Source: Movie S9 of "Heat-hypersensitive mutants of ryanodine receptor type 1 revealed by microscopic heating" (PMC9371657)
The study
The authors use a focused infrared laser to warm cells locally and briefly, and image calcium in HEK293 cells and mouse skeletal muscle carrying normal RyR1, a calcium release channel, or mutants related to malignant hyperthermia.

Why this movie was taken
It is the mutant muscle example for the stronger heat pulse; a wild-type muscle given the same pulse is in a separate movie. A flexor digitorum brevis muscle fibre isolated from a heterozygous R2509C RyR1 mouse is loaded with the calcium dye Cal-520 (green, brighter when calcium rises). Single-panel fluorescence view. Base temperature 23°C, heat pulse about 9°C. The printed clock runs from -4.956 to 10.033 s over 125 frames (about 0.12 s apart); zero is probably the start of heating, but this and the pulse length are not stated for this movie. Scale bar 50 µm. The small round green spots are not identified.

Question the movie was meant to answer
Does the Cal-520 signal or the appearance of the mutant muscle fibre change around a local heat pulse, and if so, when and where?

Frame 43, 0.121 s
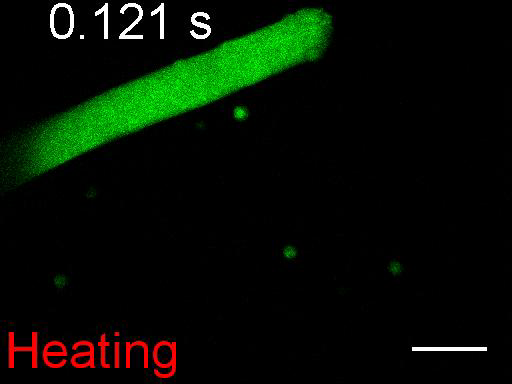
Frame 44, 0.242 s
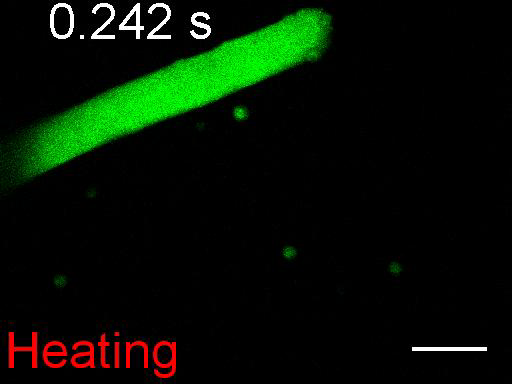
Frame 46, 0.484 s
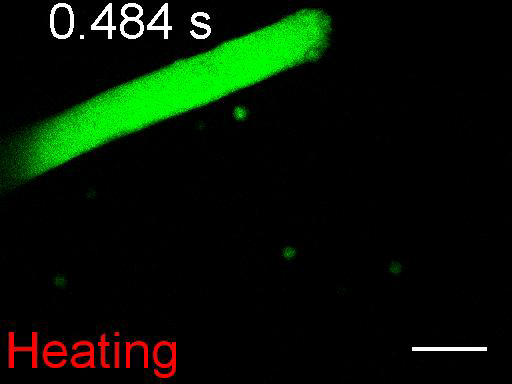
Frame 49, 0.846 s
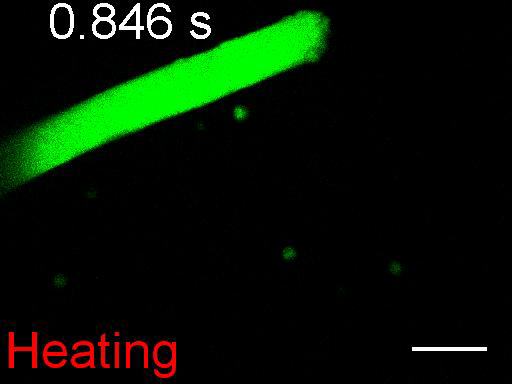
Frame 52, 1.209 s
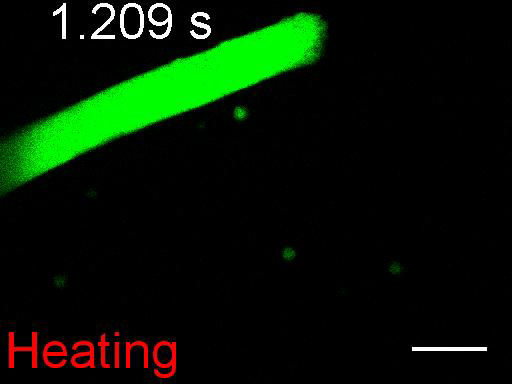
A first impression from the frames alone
Some loose particles move toward the fibre's concave side during heating, the same direction in which the fibre end swings. Seen: one spot on the concave side shifts by about 2-3 µm, mostly in the first 2 s of heating. It then stops and stays displaced by most of that distance at the end. A second spot, absent at 4.352 s, enters from the convex side by about 4.714 s. It moves roughly 10 µm toward the fibre, slows soon after the heating label disappears, and then stays put. It is partly hidden by the clock text, so its track is rough. Other spots, including the one beside the fibre, hold still, so this is not stage drift. Inference: heating probably stirs the bath by convection, thermophoresis or laser forces. Part of the tip's sideways swing could then be drag on, or lifting of, a poorly attached end rather than sarcomere shortening. This would also suit the companion wild-type fibre, whose end moves without a calcium rise. The notes treated the nearby stationary spot as a fixed reference and did not consider bath flow.

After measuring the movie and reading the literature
Heating moves loose specks; muscle tip probably contracts
During local laser heating two of eight specks around one mutant mouse muscle fibre move, perhaps because the bath is stirred, but the fibre tip itself most likely moves because the muscle contracts: a published image of another fibre with its motor protein blocked shows no comparable tip movement.

What could not be tested comes first: there are no tracer beads, no stated laser position and no second recording with moving specks. The speck motion is seen; its cause is inferred.

A mutant muscle fibre is warmed by about 9°C for five seconds. Two of eight specks move. One on the concave side shifts about 3 µm in the first three seconds and remains mostly displaced. It was creeping slightly beforehand, but its speed rises about ninefold with heating, and the shift survives subtraction of that trend. Another, on the convex side, appears at 4.47 s, travels at about 12 µm/s until heating stops, then at about 4 and 1 µm/s. The other six stay within about 0.6 µm, so the stage did not move. In three other muscle movies 0 of 11 specks moves this way, including 0 of 4 under the same pulse. They may be stuck, but this is a non-repeat.

When the tip springs back, neither speck follows, so the fibre's motion is a poor explanation. Inflow along the floor to a warm plume on the concave side is the favoured reading, at about even odds. Such inflow is known from laser heating elsewhere. Several measurements speak against it: the concave-side speck stops while heating continues, the convex-side one drifts for two seconds afterwards, and the tracks cross 148-185 µm from the fibre, about twice as far as the source marked for a similar fibre.

The claim that flow swings the tip is not supported. The tip retracts 11-13 µm along its axis, depending on method, and 6 µm sideways, chiefly after the calcium signal rises, and re-extends at about 45 µm/s. The paper says the fibre contracts. In Fig. S11A the one mutant fibre shown under the myosin inhibitor BTS, similarly heated and with calcium rising, keeps its tip within about 2 µm. It is a different fibre, time-averaged, so this is strong but not decisive.

The wild-type fibre under the same pulse is the awkward case: its end retracts while its signal falls. Its edge landmarks converge from both sides by about 2.4% and recover, as real shortening would and one-way drag would not. Heat-driven shortening without calcium is known in myofibrils, at higher temperature. Its end also blurs, so part of the retraction there, and possibly here, is tilt.

The paper prints both moved specks in Fig. S9C without comment. The observation stands; flow is plausible but ordinary and unrepeated; contraction remains the best account of the tip in this fibre. Beads at several heights beside a BTS-treated fibre would settle it.

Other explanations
For the specks:
Thermophoresis or optical force: about 15%. Not separable from convection with two tracks; beads in PMC7644619 move away from heat by thermophoresis, opposite to the converging direction.
Fluid pushed by the contracting fibre: about 15%. For: B's time course resembles the tip's. Against: B does not return with the tip; G continues when the tip reverses. B's apparent head start over the tip is small and uncertain.
Chance drift of loose debris: about 15%. For: B crept before heating; G has no pre-heat record; no repeat. Against: B's speed rises about ninefold in heating; G's speed falls about threefold across laser-off.
Lensing, focus or stage drift: about 5%. Against: persistent shifts, six static spots. For: spots dim 16-43% in heating, so focus or temperature alters their images.

For the tip:
Drag or lifting by flow as a substantial cause: about 7%. For: same general direction as the specks; the S8 end moves without a visible signal rise. Against: evidence above. An unusually loose tip in S9 is not excluded.
Apparent retraction mainly from tilt out of focus: about 8%. For: S8 end blur; drifting focus noted in SI Methods. Against: a sharp, blunt tip stays visible throughout in S9.

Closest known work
PMC7644619 (opened) is nearest for the specks: laser heating drives convection; particles near the substrate move toward the hot spot, rise and circulate, while thermophoresis pushes away. Differs: absorbing nanotubes, 808 nm light, roughly 100 µm chamber, about 1 µm/s, no muscle.
PMC10591409 (opened) is nearest for motion without a visible calcium rise: 1,455 nm heating reversibly shortens skeletal myofibrils in relaxing solution. Its myofibril threshold, about 40°C, is above the 32°C here, so the match is imperfect.
PMC5662569, PMC7589520: search listing only.
PMC9371657 (source, opened): contraction and BTS fibre.
What is left as new: only that two loose specks beside this fibre move under this published pulse, with the timing measured here.

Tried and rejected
Laser position from spot dimming: inconsistent between on and off. Laser position from track crossing: moves by 37 µm with the frames chosen and disagrees with Fig. S11A; the first bootstrap ignored that. Upper-edge kymograph of S9: spoiled by saturation and clock mask. Fibre width: threshold bias. S8 apparent tip retraction of 16-17 µm: partly blur; replaced by edge landmarks. Loose-looking cell in HEK movie S2: confounded by brightness, no verdict. G speed at frames 86-88 has only three points; its interval is not meaningful and is not used.

